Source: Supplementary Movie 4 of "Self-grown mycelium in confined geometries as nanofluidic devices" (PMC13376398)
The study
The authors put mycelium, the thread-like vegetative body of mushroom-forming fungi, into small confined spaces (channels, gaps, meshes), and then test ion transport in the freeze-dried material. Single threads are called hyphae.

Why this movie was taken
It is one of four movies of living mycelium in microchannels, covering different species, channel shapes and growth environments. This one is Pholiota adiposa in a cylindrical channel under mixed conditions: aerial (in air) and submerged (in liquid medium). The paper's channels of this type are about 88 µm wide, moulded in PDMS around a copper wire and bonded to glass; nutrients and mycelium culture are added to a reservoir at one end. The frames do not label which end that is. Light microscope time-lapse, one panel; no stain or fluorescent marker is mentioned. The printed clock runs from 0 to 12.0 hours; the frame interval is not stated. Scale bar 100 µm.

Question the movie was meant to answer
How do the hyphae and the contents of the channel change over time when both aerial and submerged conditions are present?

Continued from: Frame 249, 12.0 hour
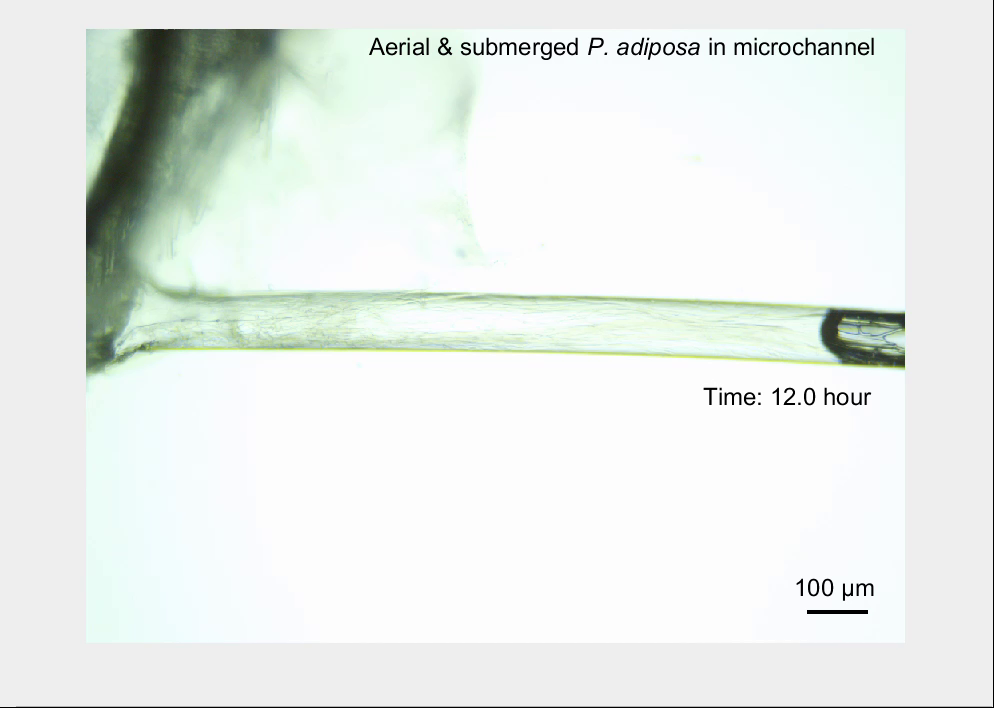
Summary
*P. adiposa* colonises the channel as two populations that are probably linked: a submerged mesh in medium, and aerial hyphae that cross the meniscus into air. Medium advanced about 0.7 mm in 12 hours without visible retreat, lengthening the plug from roughly 0.4 to 1.1 mm. It crept at first, accelerated until about 4 hours, then averaged nearly 80 µm per hour until 9.5 hours, with half-hour steps of about 25 to 64 µm. The thread already in air at the start never extended and was engulfed. A new hypha emerged mid-channel at about 1.5–2 hours, outpaced the liquid to 3.5 hours, and was probably overtaken at 4.0 hours. From 3.5 hours a persistent group of aerial threads stayed ahead at the walls, while fine hyphae occupied newly wetted space behind. From 11 hours the medium almost stalled, yet threads kept extending, and by 12.0 hours a crossing network reached the edge of the view. Tip growth, probably supplied with water and cytoplasm from the submerged hyphae, best explains this. What drove the liquid remains unresolved: capillarity, gas loss through PDMS and fluid released by hyphae are all possible.

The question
The movie answers the question partly. It clearly shows the contents changing: medium replaces air along most of the visible channel (0.0, 4.5, 7.0, 9.5 and 12.0 hours), and wetted stretches stay wet. It also shows hyphae filling the wetted stretch, first as sparse threads and then as a lengthwise mesh, while the older mesh stays in place. Aerial extension is most convincing at 11.5–12.0 hours, when threads advance past an almost stationary meniscus. The movie does not show what moves the liquid or whether each aerial thread joins a submerged hypha, and most single tips cannot be followed throughout. In the paper's companion movies of the same species, leading submerged tips advance at about 100 µm per hour, whereas the purely aerial front gains only about 0.2 mm in 24 hours and no medium enters its channel. The aerial tips here, close to medium, grow nearly at the submerged pace. Each condition is one channel, so this is a comparison, not a test.

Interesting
1. Aerial tips at the leading wall advanced at a nearly constant 80 µm per hour from 3.5 to 11 hours, while the liquid's pace varied about 2.5-fold. Growth may be set by internal supply from nearby submerged hyphae rather than by the movement of the liquid. I am moderately confident, because tips were compared as groups. Tracking single tips at higher magnification, with plugs of medium held at set distances behind them and with a growth inhibitor, would test this.

2. Medium invaded a channel moulded in PDMS, normally water-repellent, then stalled as more hyphae appeared across its surface. Secreted surface-active proteins could promote wetting: in other mushroom-forming fungi hydrophobins lower the surface tension of water [PMC5445765], and crude extracts make Teflon water-wettable [PMC7889135]. Crossing hyphae could instead pin the meniscus, or hold films of medium between them. My confidence is low. Channels without mycelium, with killed mycelium or with culture filtrate, plus contact-angle measurements and a dye in the medium, would separate these causes.

3. Aerial threads overtaken by liquid probably became part of the submerged mesh, so aerial hyphae may pioneer space later used for absorption. I am moderately confident that they were wetted, but do not know whether they kept growing or changed physiology. Following labelled hyphae through the meniscus, with vesicle and hydrophobin reporters, would show whether they switch state.

